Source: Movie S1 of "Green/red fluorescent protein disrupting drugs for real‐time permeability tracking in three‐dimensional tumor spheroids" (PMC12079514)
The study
The authors grow three-dimensional tumor spheroids from cancer cell lines that express fluorescent proteins, add small-molecule anticancer drugs, and use live automated fluorescence microscopy to study how drugs behave in the spheroids over time.

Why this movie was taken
It belongs to a comparison of several drugs in mature spheroids. It shows one spheroid of Cal33 cells (human head and neck squamous cell carcinoma) expressing enhanced GFP, grown for 96 h in a round-bottom ultra-low attachment well and incubated with neratinib, a covalent EGFR inhibitor (0.03 mg/mL according to the text for this experiment). Only the GFP channel is shown (green = GFP signal); there is no brightfield and no untreated control in the frame. Single panel, LionHeart FX automated microscope. The printed clock runs from 0:00:00 to 5:00:00 (h:min:s); the frame interval is not stated. Scale bar 1000 µm.

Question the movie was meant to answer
Does the GFP signal of the spheroid change during incubation with the drug, and if so, when and where in the spheroid?

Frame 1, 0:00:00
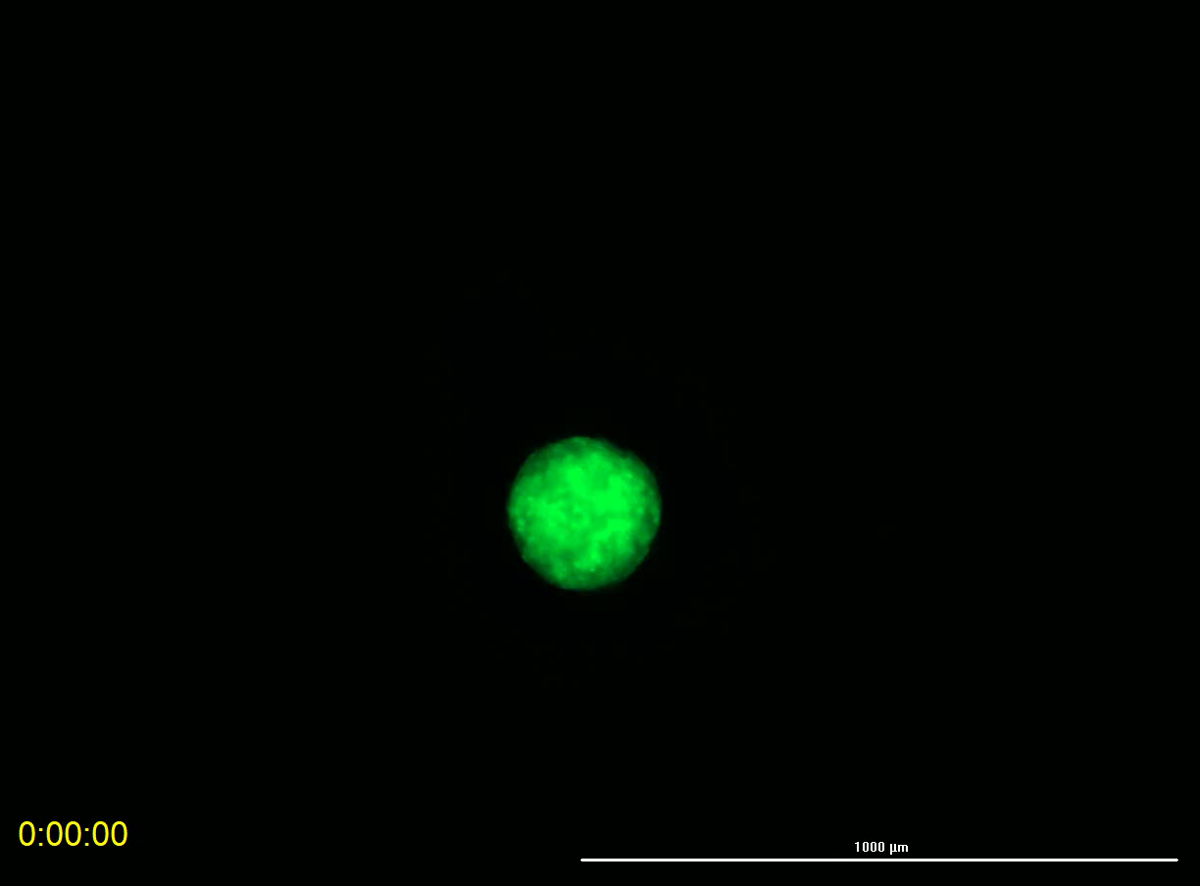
The Cal33 cells have packed into one compact, cohesive spheroid, about 260 µm across with a smooth, sharp rim. Hardly any loose cell around it glows, although the companion brightfield recording of this same spheroid shows small bodies, probably cells without GFP, stuck to its surface and clumped on the lower right flank. After 96 h without a surface to grip, the cells hold to one another, in epithelial spheroids typically through E-cadherin junctions and matrix. At this radius, around 130 µm, oxygen probably still reaches much of the core, so a large necrotic centre is not expected.

Each cell makes its own GFP, which stays in the cytosol while the membrane is intact and fluoresces while the protein stays folded and the pH near neutral. Signal throughout the spheroid therefore suggests mostly intact, expressing cells. The patchiness probably reflects unequal expression between cells; the dimmer rim is expected where widefield light passes through less tissue, and the brightest patches are at saturation, which could hide early small losses.

Neratinib covalently blocks EGFR and HER2, which drive growth and survival signalling in many squamous carcinomas. But 0.03 mg/mL is roughly 54 µM, far above what kinase inhibition needs, so direct toxicity is plausible. The drug must also diffuse inward through the cell layers, so the test is whether GFP falls, and whether rim cells lose it before the core. No damage to the main mass is evident yet.

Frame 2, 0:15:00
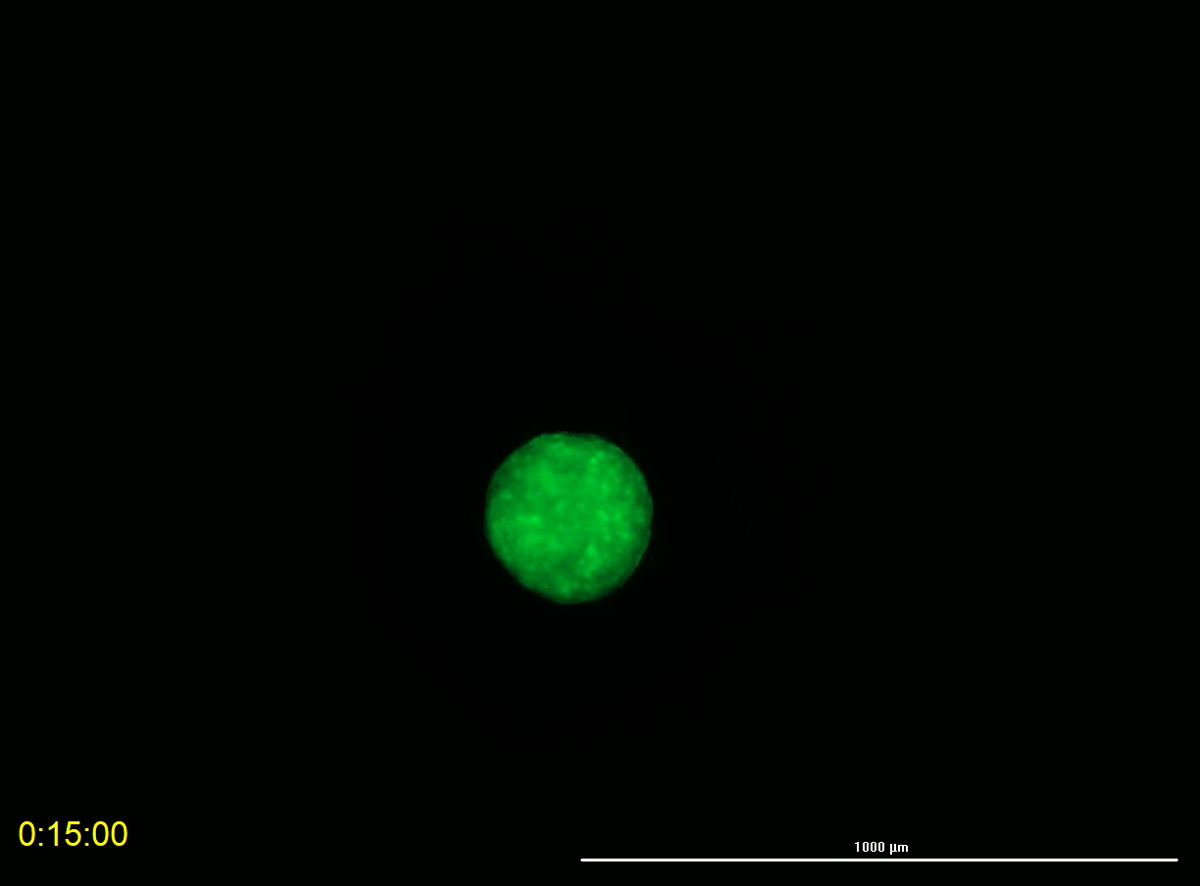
The spheroid swells within the first 15 minutes while its interior dims. It widens from about 260 to 285 µm with a still-sharp rim, and the companion brightfield recording shows the body itself widening by the same amount, so this is real enlargement, not blur; if it is equal in all directions, volume rises by about a third. Division cannot add that so fast. Companion spheroids given afatinib or osimertinib widen by 7–8% over the same 15 minutes, so the swelling is not specific to neratinib. It is probably water uptake or loosening after dosing or a change of conditions, and the mass may also settle flatter; failing ion pumps are not required to explain it.

The centre dims by about 30%, but the rim hardly at all, and the GFP summed over the spheroid falls by only about 3%, although saturation at the start may hide some loss. The cells have therefore mostly kept their GFP and spread it over about 20% more projected area. The patches turn together by about 20° as they move apart, which suggests that the ball rolled slightly while its cells kept their neighbours. No rim-first loss is visible, though widefield light mixes depths.

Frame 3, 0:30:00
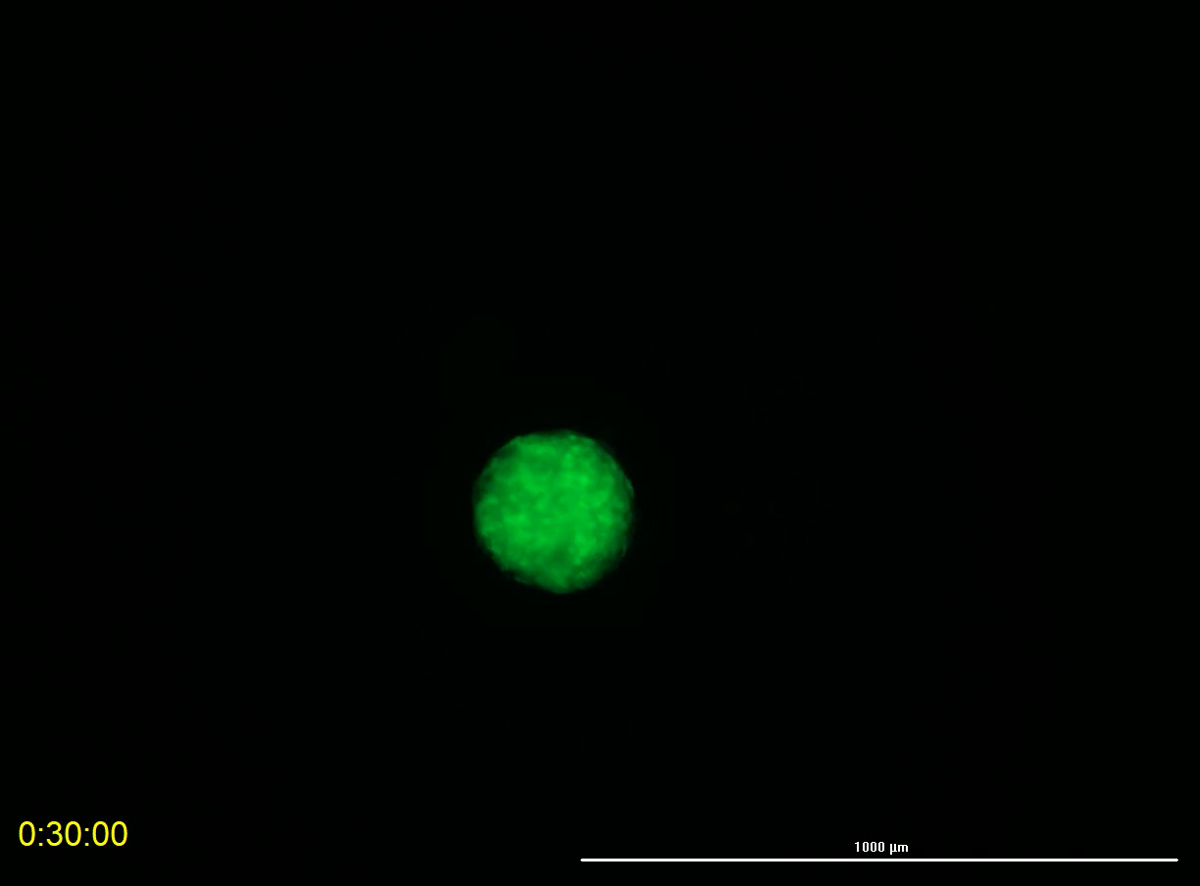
The outermost cells are now changing before the interior: the smooth edge has become ragged, with faint cells or fragments standing out from it and dim gaps between them, most clearly along the lower and side margins. The outermost tenth of the radius has lost about a quarter of its GFP. The rim meets the drug first and at the highest concentration, so these cells are probably rounding up, loosening their junctions or leaking GFP as membranes fail; a small focus shift could exaggerate the softness.

The interior keeps about the same GFP signal, and several bright patches hold their relative positions, so most inner cells still retain their protein. The early dimming has therefore not simply continued.

The fluorescent outline has shrunk from about 285 to 272 µm, or 6–7 µm per side, less than a typical cell layer. The companion brightfield recording shows the body itself narrowing by about 4 µm per side, so slight contraction and fading rim cells both contribute. The swelling has partly reversed. The spheroid given afatinib also partly shrinks back over this interval, so this rebound, like the swelling, is probably not part of neratinib's rim-first effect.

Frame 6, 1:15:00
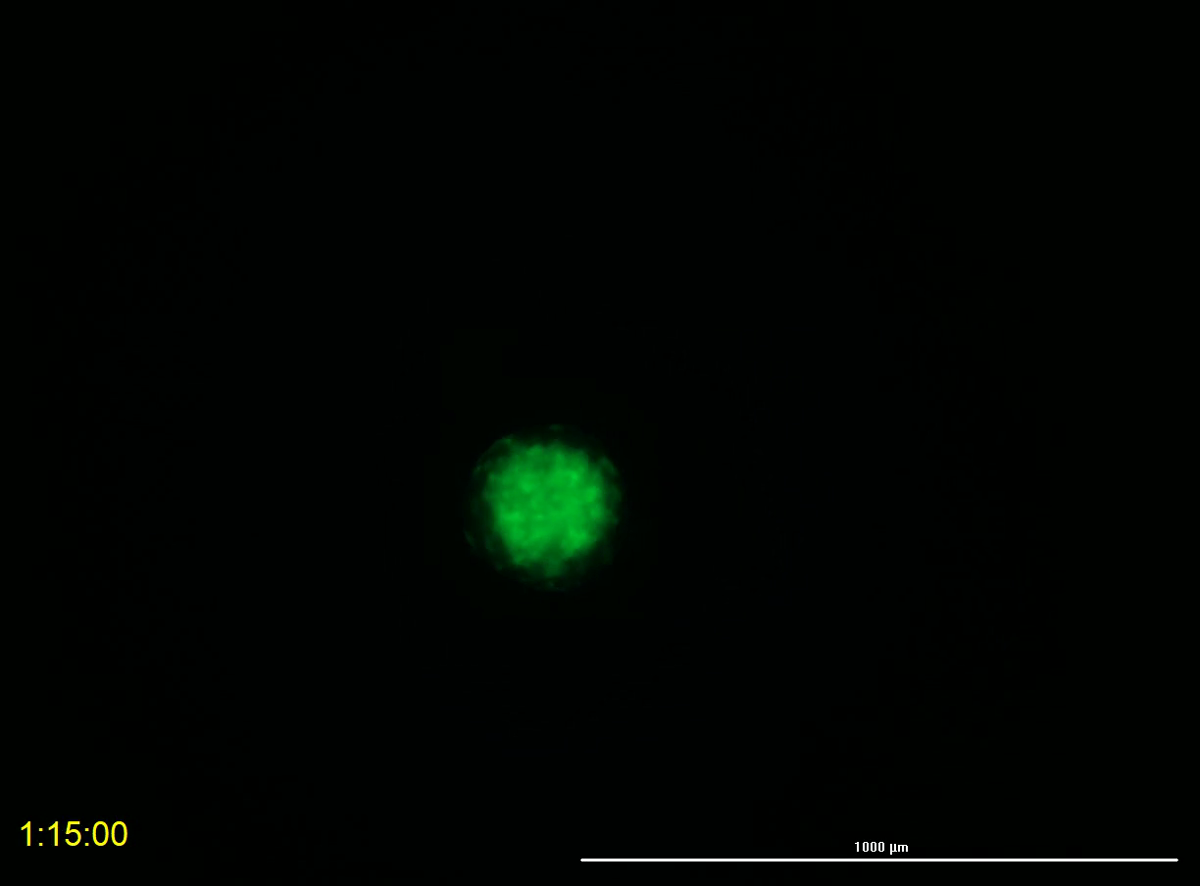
The outer cell layers are now losing their GFP progressively, and the loss is moving inward. Dim gaps opened just beneath the edge, then merged into a dark shell about 35 µm deep, roughly two to three cell layers, deepest along the left and lower flanks. A few faint cells still mark nearly the old outline around a bright core of about 210 µm. The companion brightfield recording shows the body still about 283 µm wide, so the rim cells have faded in place and the core's narrowing is not contraction. If the shell is even all round, it holds about 60% of the spheroid's volume, but it is not yet empty, because the total signal has fallen by only about a third since 0:30.

GFP is probably escaping through failing membranes, since EGFP turns over too slowly for halted synthesis to empty cells within 45 minutes. Bleaching should not spare the core, whose patches keep nearly all their brightness and their arrangement. The pace of the front need not be that of free diffusion, which could cross this radius within minutes: in HepG2 spheroids a dye of drug-like size took about 30 to 125 minutes to plateau in the core, depending on spheroid age (PMC6425026). Slow penetration, trapping of neratinib by outer cells, or killing that needs accumulated exposure could each set it.

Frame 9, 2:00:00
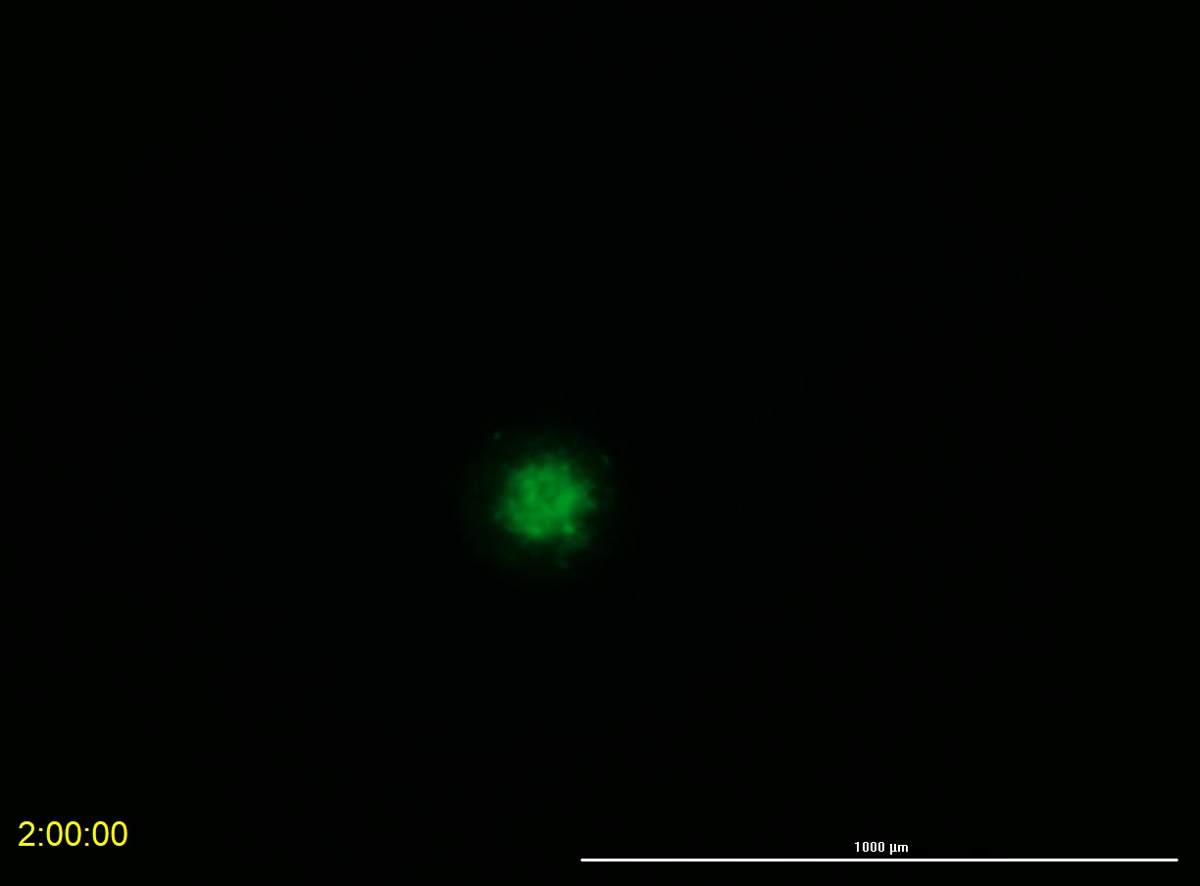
The loss of GFP keeps advancing toward the centre at a fairly steady pace. The bright core narrows from about 210 to 150 µm across, so the front moves in roughly 30 µm, or about two cell layers, in 45 minutes. If the core is round, only about a seventh of the spheroid's volume still holds strong GFP. The front is uneven, and a tongue of cells on the lower right flank lags behind.

A steady front fits dose-limited killing: each layer probably takes up and binds neratinib until its membranes fail, then lets more drug through. Contraction is ruled out as the cause, because the companion brightfield recording shows the whole body widening slightly, from about 283 to 292 µm, while its core shrinks. The emptied cells may be taking up water or loosening. Two last remnants near the top still sit at about the old outline while most other rim cells have faded.

The core is now dimmer too, by about a fifth at its centre. Inner cells may be starting to leak, but in widefield, losing the cells above and below would also dim it. The faint surrounding haze could be escaped GFP held among dead cells, or out-of-focus light.

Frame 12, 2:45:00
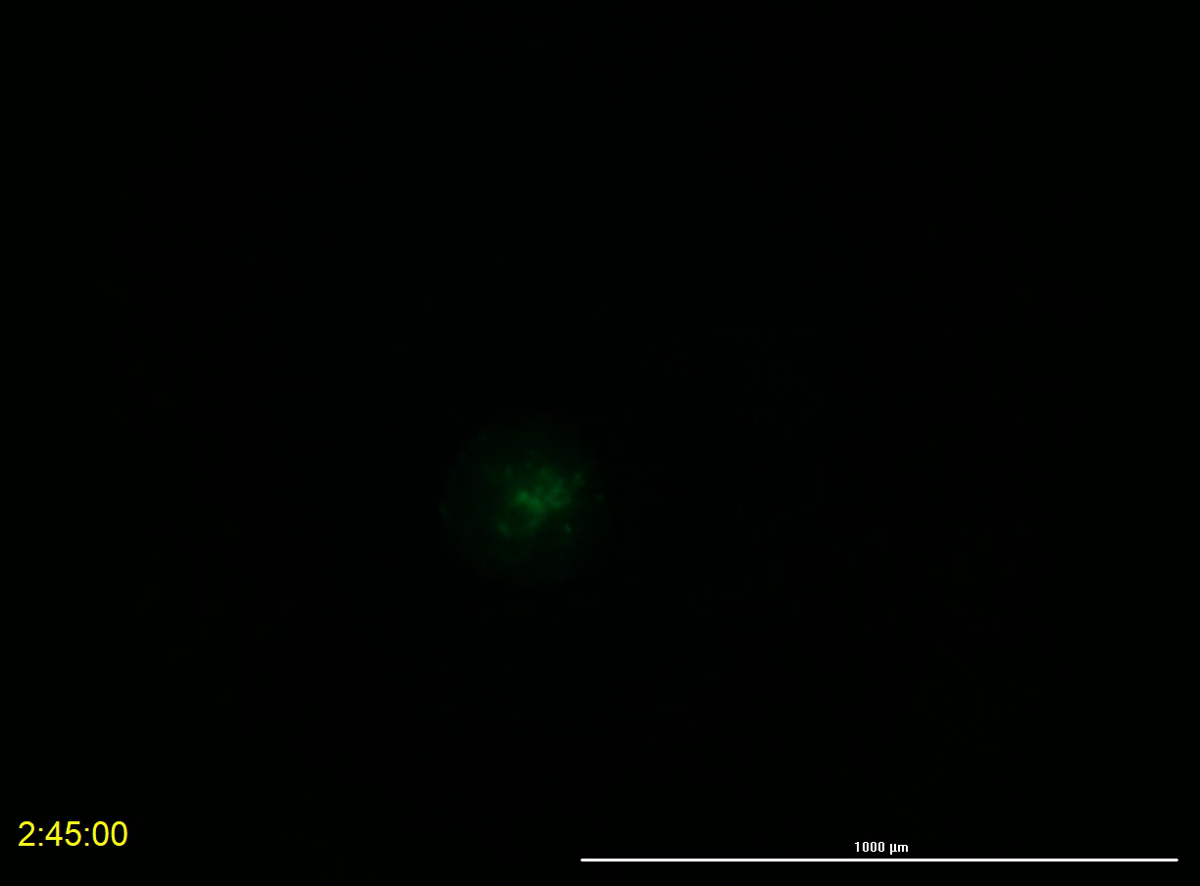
The last GFP-bright cells in the interior are now failing, and the orderly inward front gives way to patchy, cell-by-cell loss. The core first narrows from about 150 to 125 µm across in half an hour, then changes little in width but loses over 40% of its peak brightness in 15 minutes and splits into small clusters and isolated cells. Because gaps open within the core itself, inner cells are probably leaking their own GFP, which earlier could have been only an effect of losing cells above and below. Neighbours fading at different times suggests that they differ in drug uptake, tolerance or starting GFP.

The faded cells have not dispersed: a faint disc remains around the core, and the companion brightfield recording shows the body still whole at about 290 µm, so the spheroid persists as a cohesive mass, probably of permeable cells. Residual or trapped GFP may produce the faint signal, as could drug or cell autofluorescence. The survivors lie off-centre within it, nearly 30 µm away from the centre on the side opposite the left flank, consistent with deeper early loss there, although uneven swelling of the dead shell or a slight roll could also offset them.

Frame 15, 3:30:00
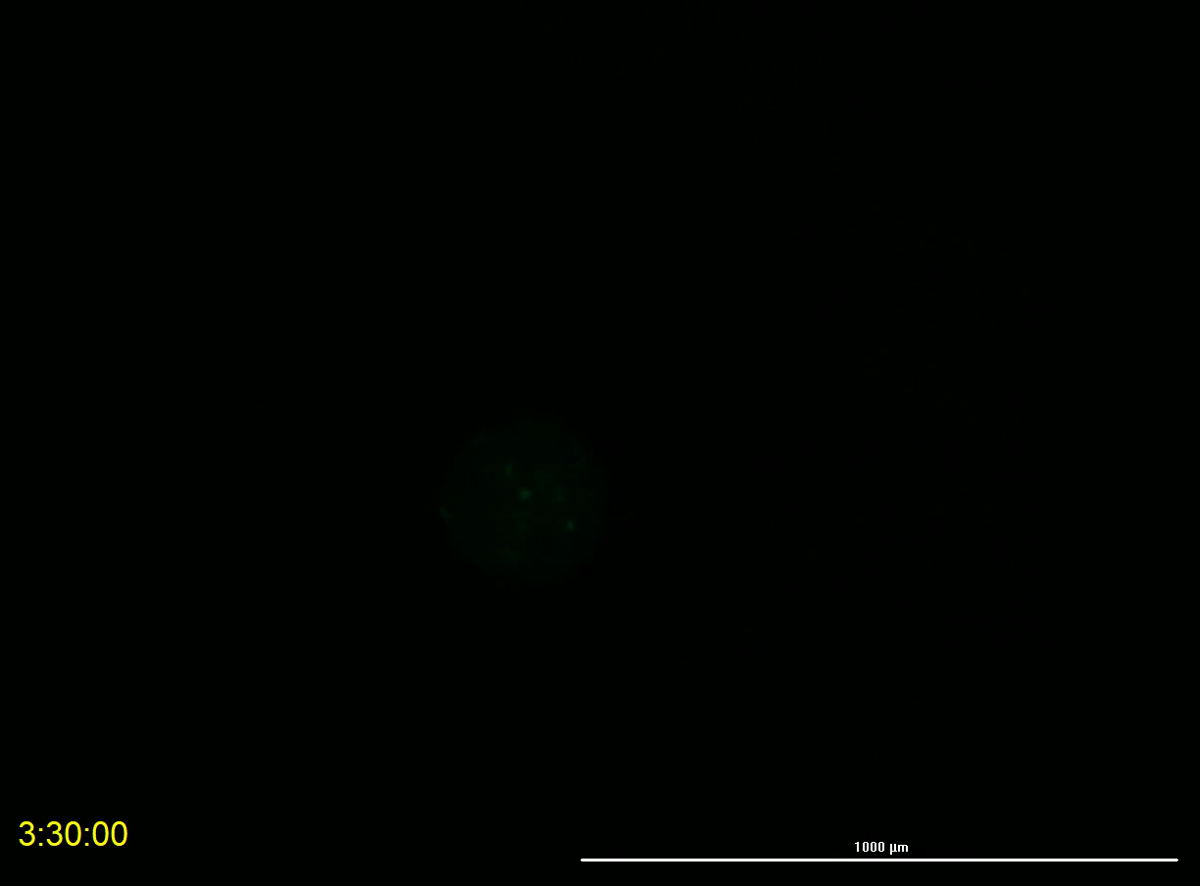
The interior cells have now lost nearly all their GFP, so the loss has reached the whole spheroid. The off-centre cluster fades quickly over about 30 minutes, leaving mostly isolated points, then little changes in the last 15 minutes: the cells that could empty probably have. Such rapid loss fits leakage through failed membranes better than blocked synthesis.

A few spots persist in place: one near the centre, two elsewhere in the interior and one on the left margin. Because the margin was exposed earliest, depth alone cannot explain them. They may be unusually tolerant cells, or dead ones holding GFP in condensed remains; GFP alone cannot tell these apart.

The dead mass still forms a round disc, about 275–280 µm wide, so its cells remain attached rather than shedding. With the core gone, out-of-focus core light can no longer explain this haze; residual GFP or autofluorescence from cells or drug probably does.

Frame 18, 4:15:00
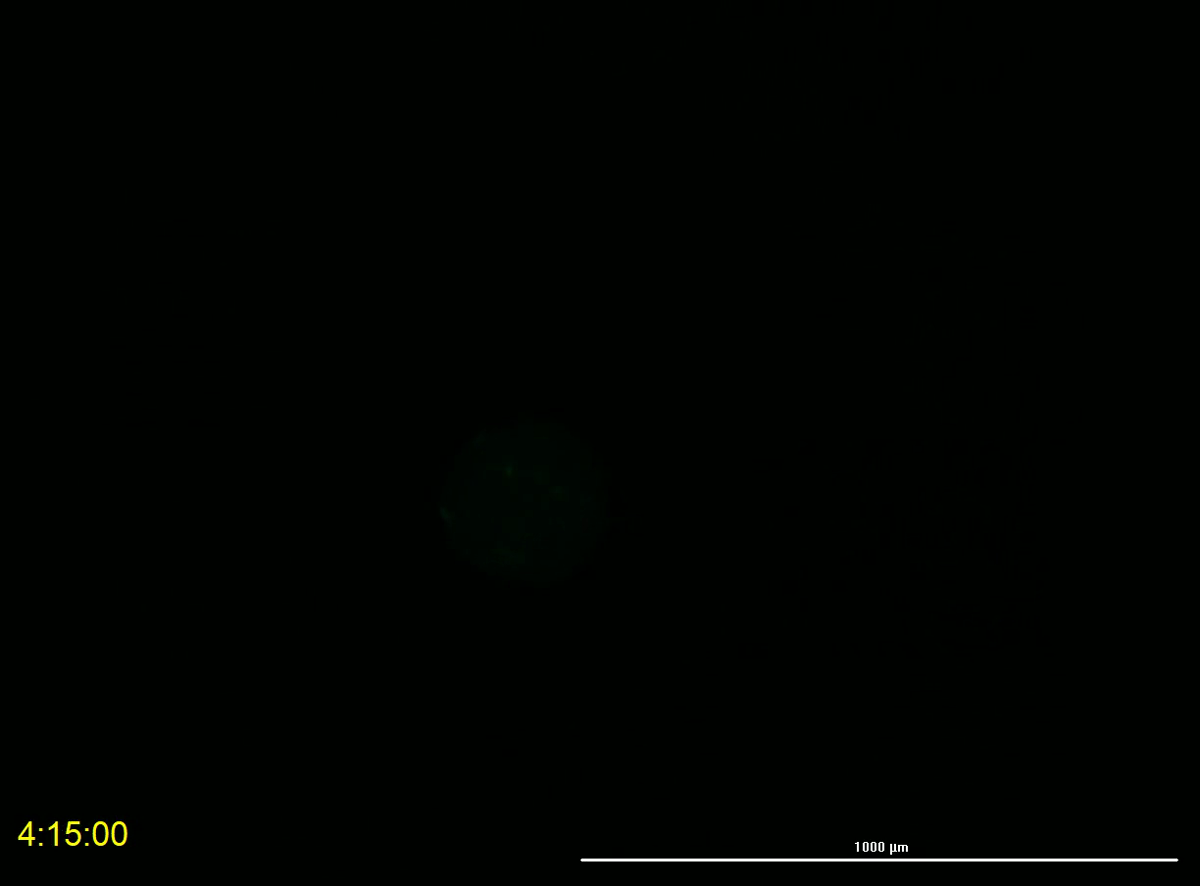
The last holdouts in the interior are now failing one by one. The spot near the centre and the one toward the right flank, the brightest at 3:30, have both lost their signal by 4:00, while their surroundings hardly change. They were therefore probably cells still intact at 3:30 whose membranes then gave way, so my earlier remark that the cells able to empty had already done so was premature.

The upper interior spot and the one on the left margin stay in place through 4:15. A margin cell has met the drug longest, so the marginal spot is more likely GFP fixed in condensed remains, or autofluorescent debris, than a living cell, though a tolerant cell remains possible.

The faint disc keeps its 275–280 µm width and its weak signal, so the dead mass still coheres. Free GFP should diffuse out of it within minutes to tens of minutes, which makes bound GFP or autofluorescence the likelier source.

